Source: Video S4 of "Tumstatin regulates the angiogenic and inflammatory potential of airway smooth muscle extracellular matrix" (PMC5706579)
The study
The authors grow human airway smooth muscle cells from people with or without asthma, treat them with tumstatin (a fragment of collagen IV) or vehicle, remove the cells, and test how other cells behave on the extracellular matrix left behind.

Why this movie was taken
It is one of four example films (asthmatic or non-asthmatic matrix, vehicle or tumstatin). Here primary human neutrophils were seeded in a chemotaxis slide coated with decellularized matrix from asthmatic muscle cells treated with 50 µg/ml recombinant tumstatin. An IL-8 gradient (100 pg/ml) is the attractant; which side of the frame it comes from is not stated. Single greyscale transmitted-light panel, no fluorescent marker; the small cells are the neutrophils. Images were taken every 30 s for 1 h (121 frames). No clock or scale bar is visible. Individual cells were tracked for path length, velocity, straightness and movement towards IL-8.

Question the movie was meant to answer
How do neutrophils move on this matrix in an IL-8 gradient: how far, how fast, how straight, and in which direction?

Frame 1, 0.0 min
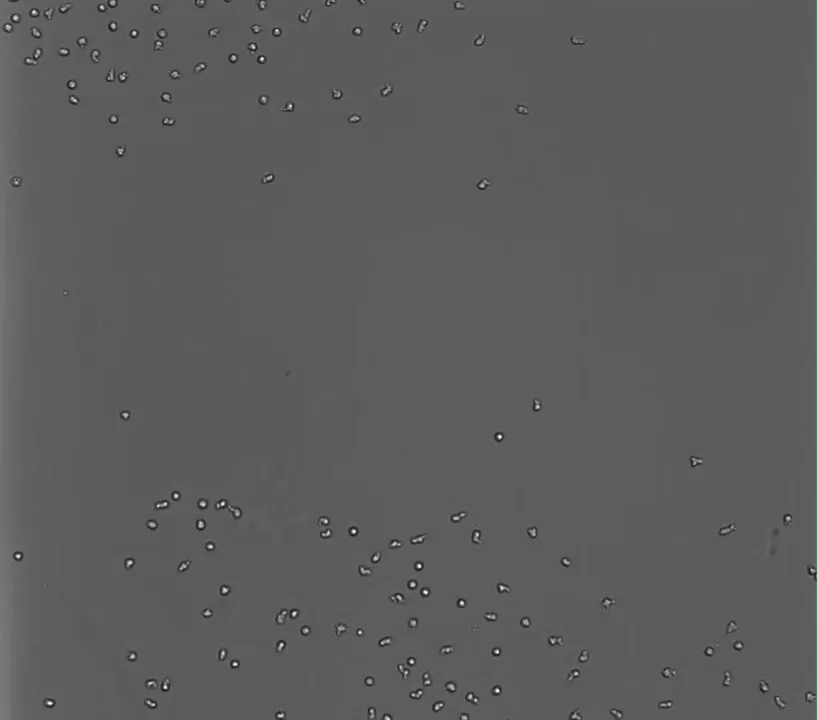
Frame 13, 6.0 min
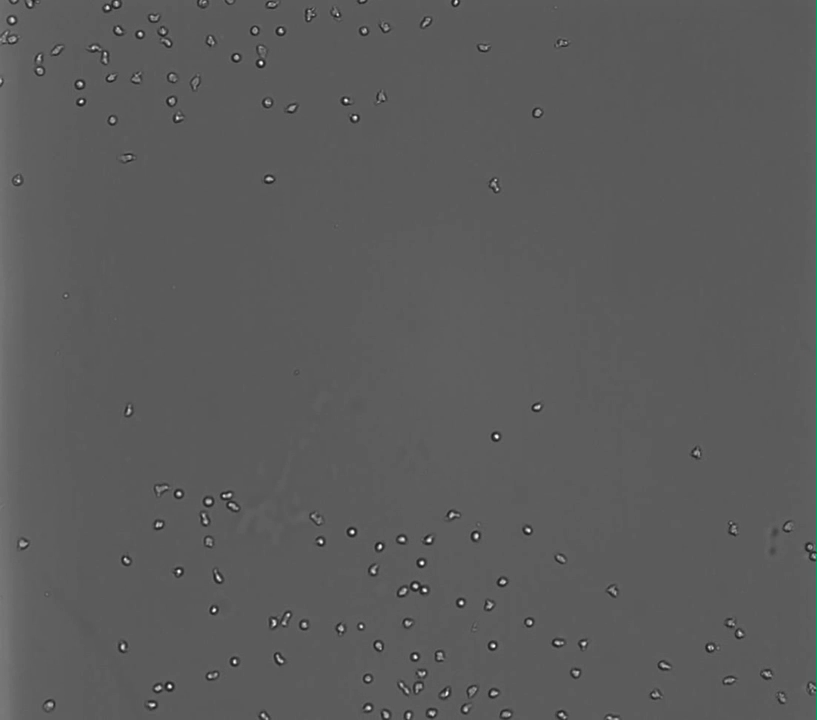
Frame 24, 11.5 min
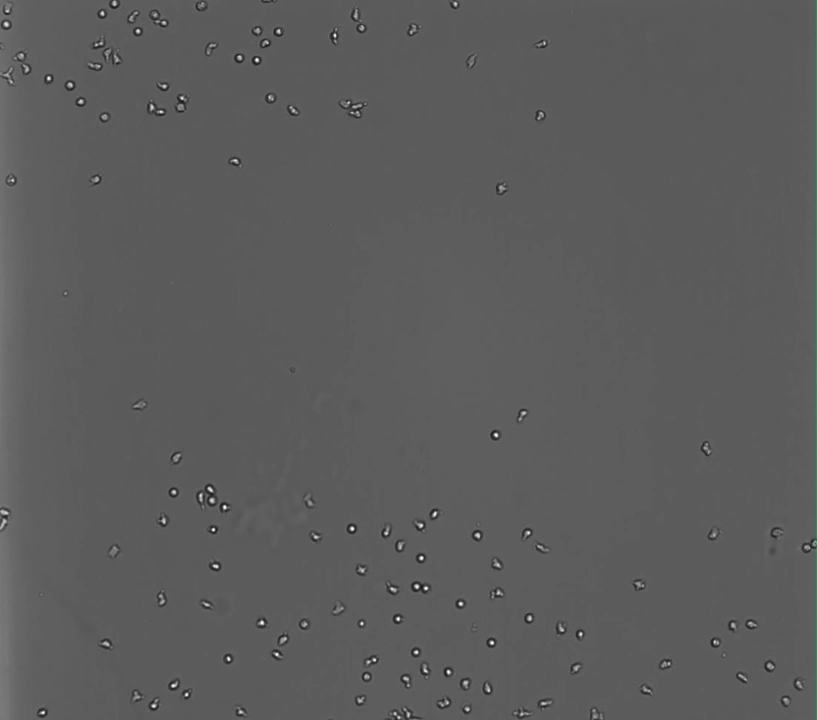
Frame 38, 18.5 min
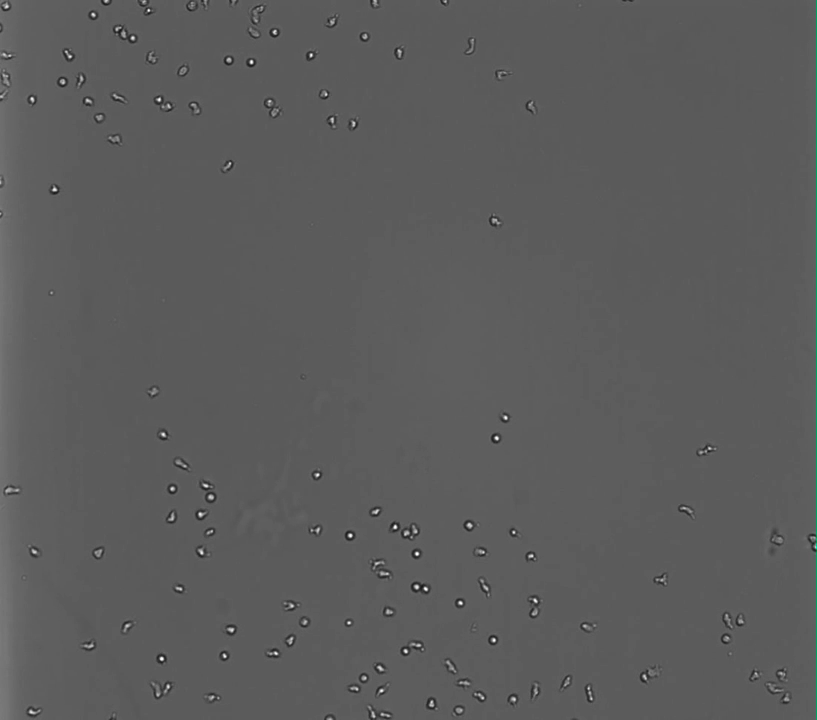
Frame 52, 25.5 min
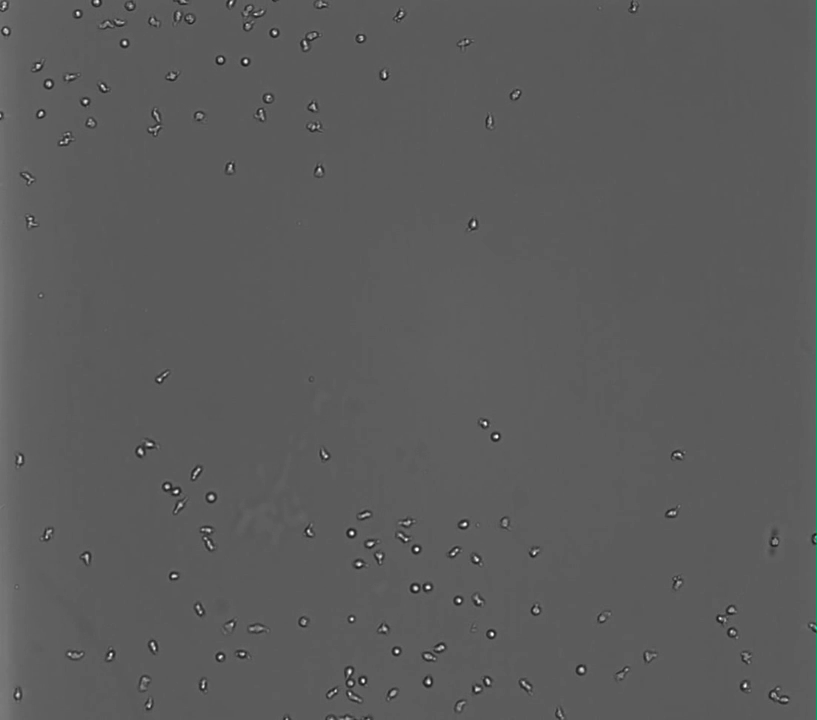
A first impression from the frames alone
One crawler travels most or all of the way around a fixed inert neutrophil and stays close to it. Seen: the crawler starts a few diameters from the isolated round cell and closes in by about 17-22 min. It then passes successively over the top (22 min), one flank (28-31 min), underneath (36-39 min) and the other flank (41-46 min), always in the same rotational sense. From about 17 to 41 min it stays within roughly one to two diameters, although the best crawlers elsewhere could leave in a few minutes. This covers about three-quarters of a circle before another crawler joins it at 48 min. A cell from that pair then ends near the original starting bearing at 60 min, but identity may swap while the pair pivots. The notes record only fragments (edging around, sliding around, separating), not one continuous orbit. Inference: the round cell may leak a short-range attractant, present an adhesive surface or tether, or hold the crawler in an inspection state that outcompetes the IL-8 cue. A chance slow walk is the main alternative.

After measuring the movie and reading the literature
One neutrophil crawls most way around another
In one of ten close contacts in this film, a crawling human neutrophil went about four-fifths of the way around a round, almost motionless neighbour and then left, which ordinary meandering plus sliding along the neighbour may be enough to explain.

Two results limit this finding. It is not a full orbit, and it is one event: 1 of 10 contacts with still cells in the film winds 270 deg or more, and none of the five or six contacts in the other three films reaches 180 deg.

What is seen is clear. Motile neutrophil A begins 49 px from an isolated round cell, closes in over 20 min, touches it until about 31.5 min, passes beneath and leaves. Its bearing rises from 39 to about 323 deg by 48 min, with only short reversals. Within 30 px it winds 272 deg in 29 min. Nothing near enough to be confused with it appears before frame 95.

The apparent return to the start belongs to crawler B. A and B meet at frames 96-101; A then goes lower right and B upper right. A nearest-cell tracker swaps them and reports a false 353 deg.

Is the round cell doing anything? Sliding past a hard obstacle does not fully explain the film. Walkers built from the crawlers' own steps predict 0.83 of ten contacts winding past 180 deg; three did (P=0.043), and all ten combined give p=0.020. Empty points agree (median 142 v 81 deg, p=0.002). But without A the excess is not significant (p=0.070; 0.053-0.10 pooled), and the ten contacts share five still cells. The chance that any of the ten reaches 270 deg by sliding is 10%, and this one was chosen because it stood out.

Holding and attraction find less support. Dwell is ordinary. Across 31 pairs crawlers do not move inwards, and a shared pull of 1 px/min would have shown. A pull from this one cell remains possible. A and B did move right, against the general drift to IL-8, but so did 6 of 14 neighbours.

I favour meandering plus sliding (62%), then edge-following by adhesion or guidance (25%), then an attractant (10%). All causes are untested; whether the round cell is alive is unknown.

The paper mentions circular trajectories on this matrix, but Figures 1 and S2 pool or re-centre the tracks and cannot show what a cell circles. Neutrophils going round obstacles are known (PMC8167051), as are round pioneer neutrophils at swarm centres (PMC8298094). What is left as new is one still neutrophil as the obstacle, a small addition.

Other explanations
(1) Edge-following stronger than simple sliding (adhesive surface, tether, contact guidance): ~25%. Against, first: removing A leaves the excess short of significance (p=0.053-0.10; p=0.070); only 5 still cells supply the ten episodes, so they are not independent; from 33 to 41 min A curves about a body-width clear of the cell. For: winding exceeds both nulls (empty points 142 v 81 deg, p=0.002; pooled p=0.018-0.040; hard obstacle p=0.020-0.043); several crawlers hug one round cell in frames 2-50. No tether is seen, but a fine one would not be resolved.
(2) Short-range attractant from the round cell: ~10%. Against, first: for 31 crawler/still-cell pairs, motion at 18-40 px is +0.33 px/min outward (CI -0.23 to 0.84; 9 of 31 inward); shifting the values by 1 px/min inward gives a CI that excludes zero, so a shared pull of that size would have been seen. A weaker pull, or one from this cell alone, is not excluded, and simulated winding and dwell barely change with such a pull, so those two measures cannot rule it out. For: A approaches at 1.86 px/min over frames 1-36, though in the direction of the general leftward drift; during 33-48 min A and B both move right (97th percentile for A), but so do 6 of 14 neighbours and 28 of 97 cells.
(3) Identity error: excluded before frame 95; explains the apparent full circle.
(4) Stage drift, flow, spliced frames: not seen. About 3% for anything else, such as a local matrix feature.

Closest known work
Nearest: PMC8167051 (opened, passages): neutrophils beneath endothelium navigate around focal adhesions as obstacles and deform. Same: a neutrophil goes round an obstacle. Differs: obstacles are subcellular and the space confined. Left as new: only that the obstacle is a still neutrophil and that one crawler winds ~285 deg round it. PMC8298094 (opened, passages): a rounded, non-motile, non-apoptotic pioneer neutrophil becomes a swarm centre in zebrafish; here one crawler visits and leaves and no cluster forms. PMC10787834 (opened, passages): review of neutrophil efferocytosis with find-me and keep-out signals; no engulfment is seen here. PMC3150345 (opened, passages): simulated amoeboid chemotaxis round small obstacles; not about cells circling a cell. PMC7213982 and PMC8152805: search results only, not opened. Nine searches found no report of one neutrophil circling a still one; they cover titles and abstracts only.

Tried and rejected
Full orbit: rejected, the second part is another cell. Slow walker: rejected. Retention by still cells: no significant excess dwell. Shared attraction of ~1 px/min: rejected with an injected-shift check. Rightward turn as a response to the round cell: not specific, 6 of 14 neighbours do it. Consistent handedness: rejected, 4 v 7 or 6 v 7. Loop in other1: two motile crawlers meeting, not an orbit. First segmentation merged touching cells and was replaced. Radial values from other1, other2 and other3 (2-9 pairs) are too few to read. No physical scale used: the paper's 0.44 um unit cannot be tied to the resized movie. Could not be run: viability, annexin V, LTB4 sensor, BLT1 or Mac-1 blockade.

